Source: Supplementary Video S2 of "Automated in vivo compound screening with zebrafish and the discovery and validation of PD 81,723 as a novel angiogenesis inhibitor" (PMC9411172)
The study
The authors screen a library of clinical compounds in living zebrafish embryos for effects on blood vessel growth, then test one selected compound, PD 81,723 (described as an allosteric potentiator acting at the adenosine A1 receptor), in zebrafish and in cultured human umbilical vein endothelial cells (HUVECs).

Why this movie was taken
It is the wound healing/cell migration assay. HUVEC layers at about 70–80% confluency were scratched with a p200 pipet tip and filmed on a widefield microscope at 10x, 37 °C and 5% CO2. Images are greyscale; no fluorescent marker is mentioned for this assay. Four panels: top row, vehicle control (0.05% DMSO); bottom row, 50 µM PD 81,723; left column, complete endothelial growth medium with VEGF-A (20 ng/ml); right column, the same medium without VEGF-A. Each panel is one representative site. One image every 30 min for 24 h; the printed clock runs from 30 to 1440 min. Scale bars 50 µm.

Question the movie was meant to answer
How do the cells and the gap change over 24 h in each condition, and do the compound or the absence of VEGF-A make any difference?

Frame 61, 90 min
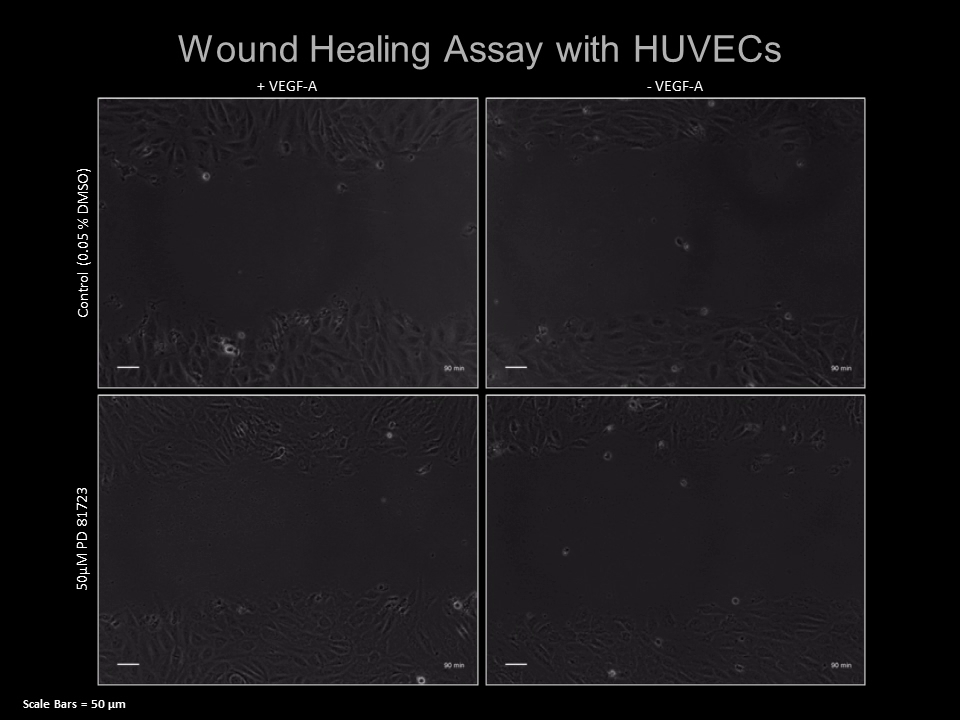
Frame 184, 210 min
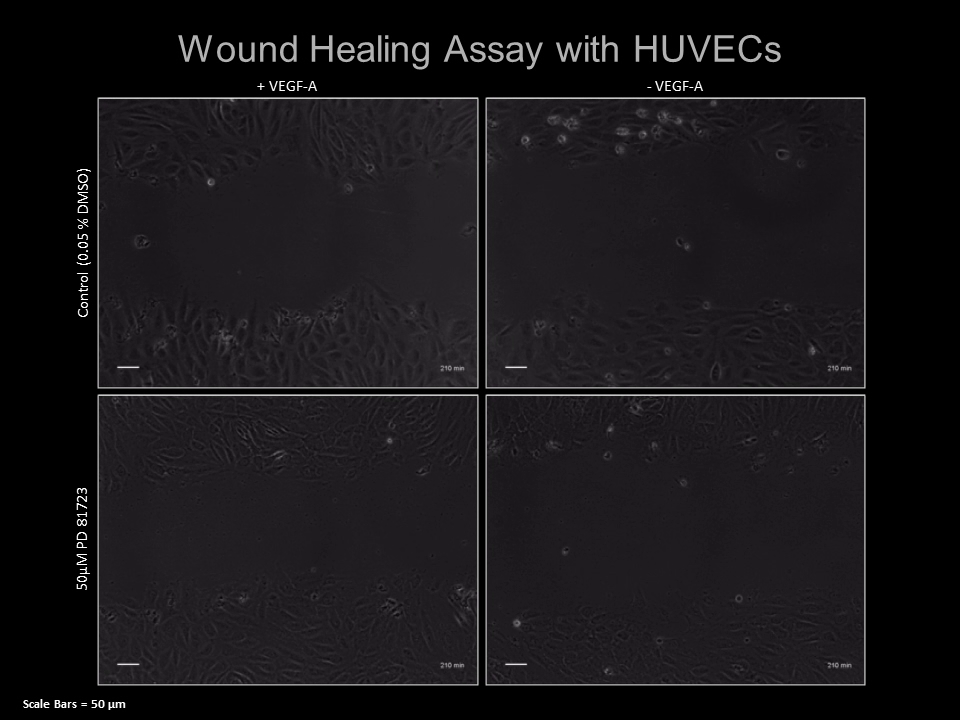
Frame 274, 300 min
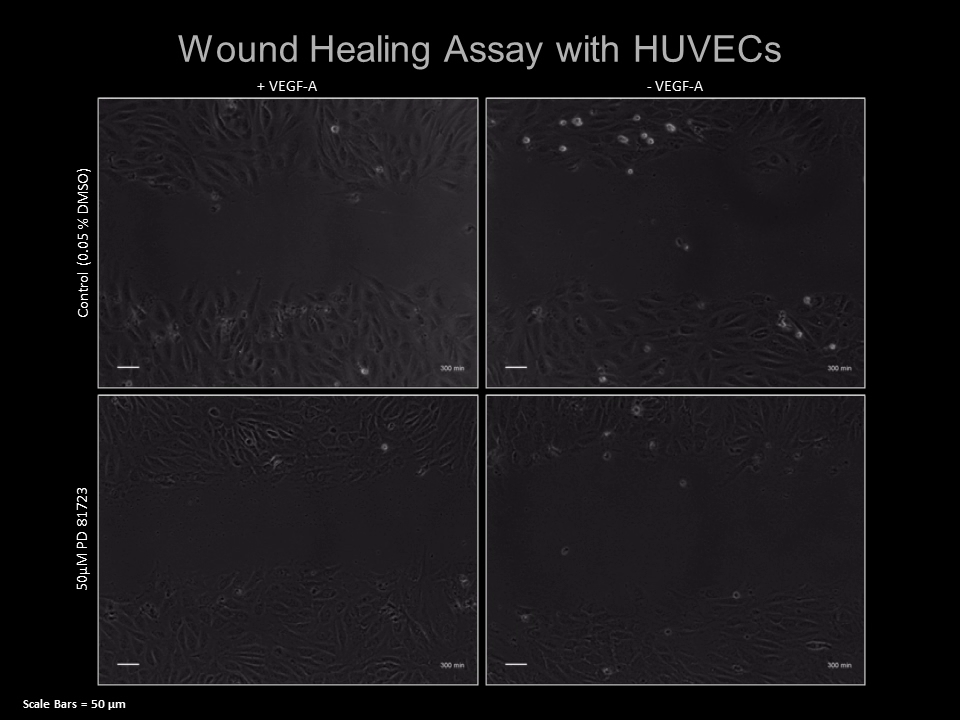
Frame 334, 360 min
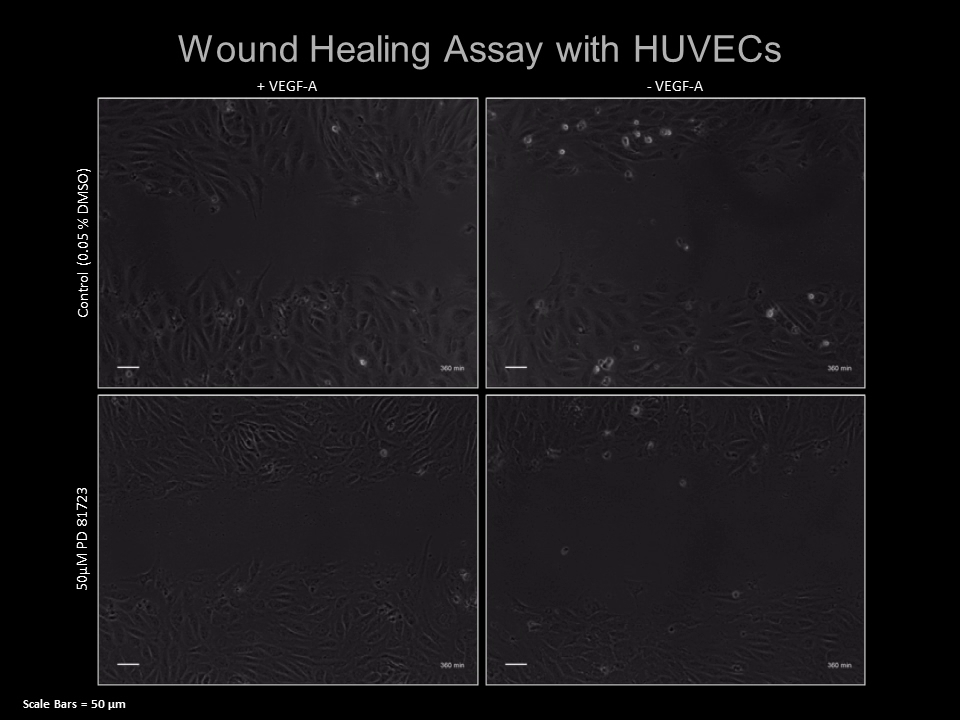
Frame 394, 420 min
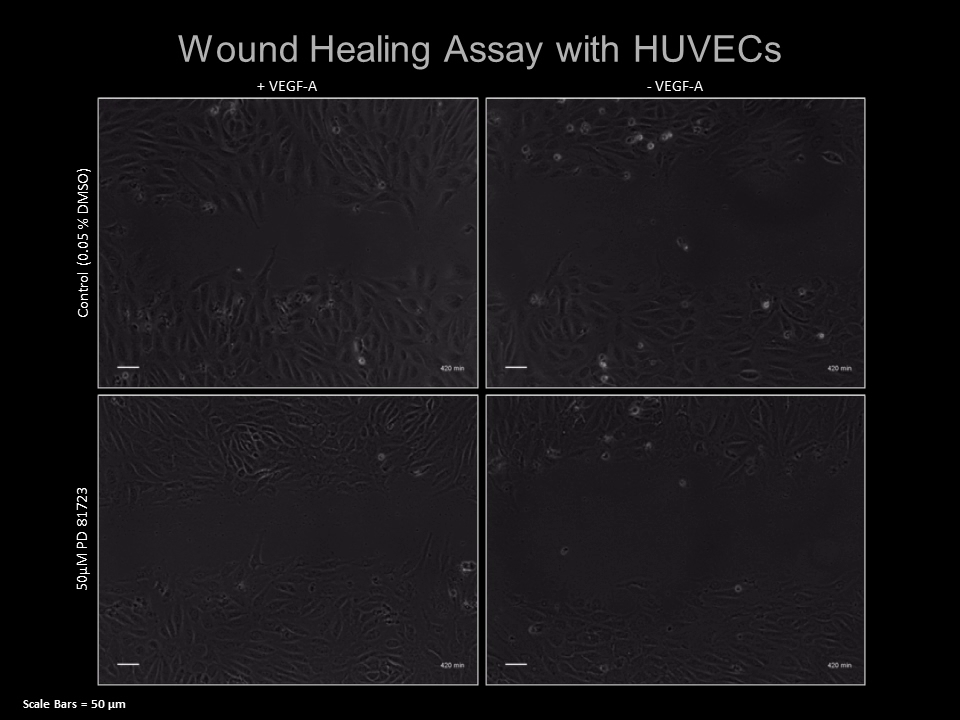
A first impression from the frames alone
About a dozen bright, granular bodies appear almost together in one patch, then compact and ride with the sheet. The frames show few bright bodies at 180 min and about a dozen at 210 min, confined to one patch. They are granular and lobed first, compact by 240-300 min, then shrink and dim while moving with the sheet. Asynchronous loss of survival signals would be expected to spread deaths over hours and across the layer. Inference: a shared local trigger, death passed between neighbours, or a clump of dying cells settling on the layer. The granular-to-compact sequence in many bodies at once favours a shared onset but does not prove they belonged to this sheet.

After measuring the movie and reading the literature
A dozen bright cell-sized bodies appear nearly together
In one strip of a scratched sheet of human vessel-lining cells without VEGF-A, about a dozen bright, cell-sized bodies appeared almost at once about 3.5 hours in and stayed for hours; whether they are cells of that strip dying together or dying cells that settled from above is not resolved.

What the file cannot give comes first: no death marker, no nuclear label, 30-min sampling, one site per condition. The only runnable test of whether flat cells were replaced came out against it. What follows concerns 1 event in 1 of 4 panels.

Between 180 and 210 min, a strip of the upper sheet near the wound edge in the vehicle panel without VEGF-A goes from about three bright objects to about twelve. Bright area rises from 139 to 728 px while background does not rise. The bodies are about 24 um wide and many are lobed, as blebbing cells are. Of nine persistent new bodies, seven fall in one small box against three expected (p = 0.0015, about 0.02 after allowing for eleven bursts tested). More bodies appear at 1440 min, but scattered, so confinement is what stands out. None of the three other panels shows an equal burst, including the other VEGF-free one.

The first reader's appearance claim holds. Three details weaken. Onset is staggered: two or three bodies were already rounding at 180 min. Brightening and shrinkage coincide with a similar change in inert debris (54 to 77 in brightness, 56 to 44 px), so focus explains part of it; dimming after 330 min is real. Bodies move with the sheet on average, but stepwise agreement is modest.

Did they belong to the sheet? I lean to yes, at about 50%. Eleven of eleven lie on the sheet, none on adjacent bare substrate, in a strip of 345 by 89 um along the edge. Against that, no hole opens and flat-cell counts hardly change (40, 36, 38) where about 30 would be expected; for only one of eleven does a particular flat cell seem to be replaced (by eye). Loose lobed bodies do arrive between images: one lands on bare substrate in the +VEGF-A vehicle panel at 210 min and has left that spot by 240. Settling keeps about 38%.

Cause is untested: scratch damage, death passed between neighbours and missing VEGF-A cannot be told apart.

The paper plots closure time (Fig. 6B) and bulk apoptosis at 24 h (Fig. 7); neither could show this, and the passages read do not mention it. The nearest known result is clustered apoptosis in fly epidermis when EGFR/ERK activity drops. If these are deaths in place, this would be a human endothelial case of that known kind. The authors' other -VEGF-A sites would be the first check.

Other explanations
1. Loose dying cells settled on the sheet (about 38%). For: no measured flat-cell loss; in the vehicle +VEGF-A panel 1 large lobed body appears on bare substrate at 210 min and is gone from that spot at 240, so loose bodies of similar look do arrive between images; 1 patch body moved past the edge by 270 min. Against: separate bodies, 0 of 11 on bare gap; but bare substrate may hold loose cells less well, so not decisive.
2. Live reversible rounding or mitosis (about 5%). Against: they persist for hours, no respreading or paired daughters seen.
3. Focus, gain or compression artefact for the appearance (under 2%): debris is unchanged from 180 to 210 min (55, 54) while the bodies appear. Focus probably explains part of the later brightening and shrinkage.
4. Chance clustering of independent deaths (about 5%): corrected p about 0.02 on post hoc counts.

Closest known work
Nearest, opened: PMC11472926 (passages): fly larval epidermis; low EGFR/ERK activity switches isolated to clustered apoptosis, near-simultaneous or within about 30 min, some clusters over 10 cells when ERK or endocytosis is inhibited. Same: grouped, near-synchronous loss under weakened receptor-kinase signalling, if ours are deaths. Differs: fly tissue, EGFR, contiguous cells, markers. Left as new: only the possible human endothelial case, 1 event, unproven.
PMC10108703 (passages): EGFR-mutant fly embryos, extrusion cascades from apoptotic clusters and wounds. Differs: epithelium, collapse.
PMC7867347 (passages): nonadherent HUVECs bleb and lose viability within two days; supports settling; no burst.
PMC4496347 (abstract in a check only; lookup in a check matched nothing): bystander apoptosis through gap junctions in cancer cells.
No paper on a burst like this in HUVECs surfaced in my searches.

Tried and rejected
Flat-cell loss by dark-body counts: no loss seen, no positive control, counts against in-place death. Automatic wound-edge position: unreliable in the right half of the patch, jumping 59 to 131 px, not used. Optical-flow residual around bodies: drop is small, already present one interval earlier, and halo-confounded. Shrinkage from area: not separable from focus. All-panel bright-object counts include debris and cell edges, so persistent new bodies were used. Later bursts in this panel (1290-1440 min) are not spatially clustered, and the largest, 11 at 1440 min, exceeds the 9 at 210 in number, so only the confinement makes 210 min unusual.

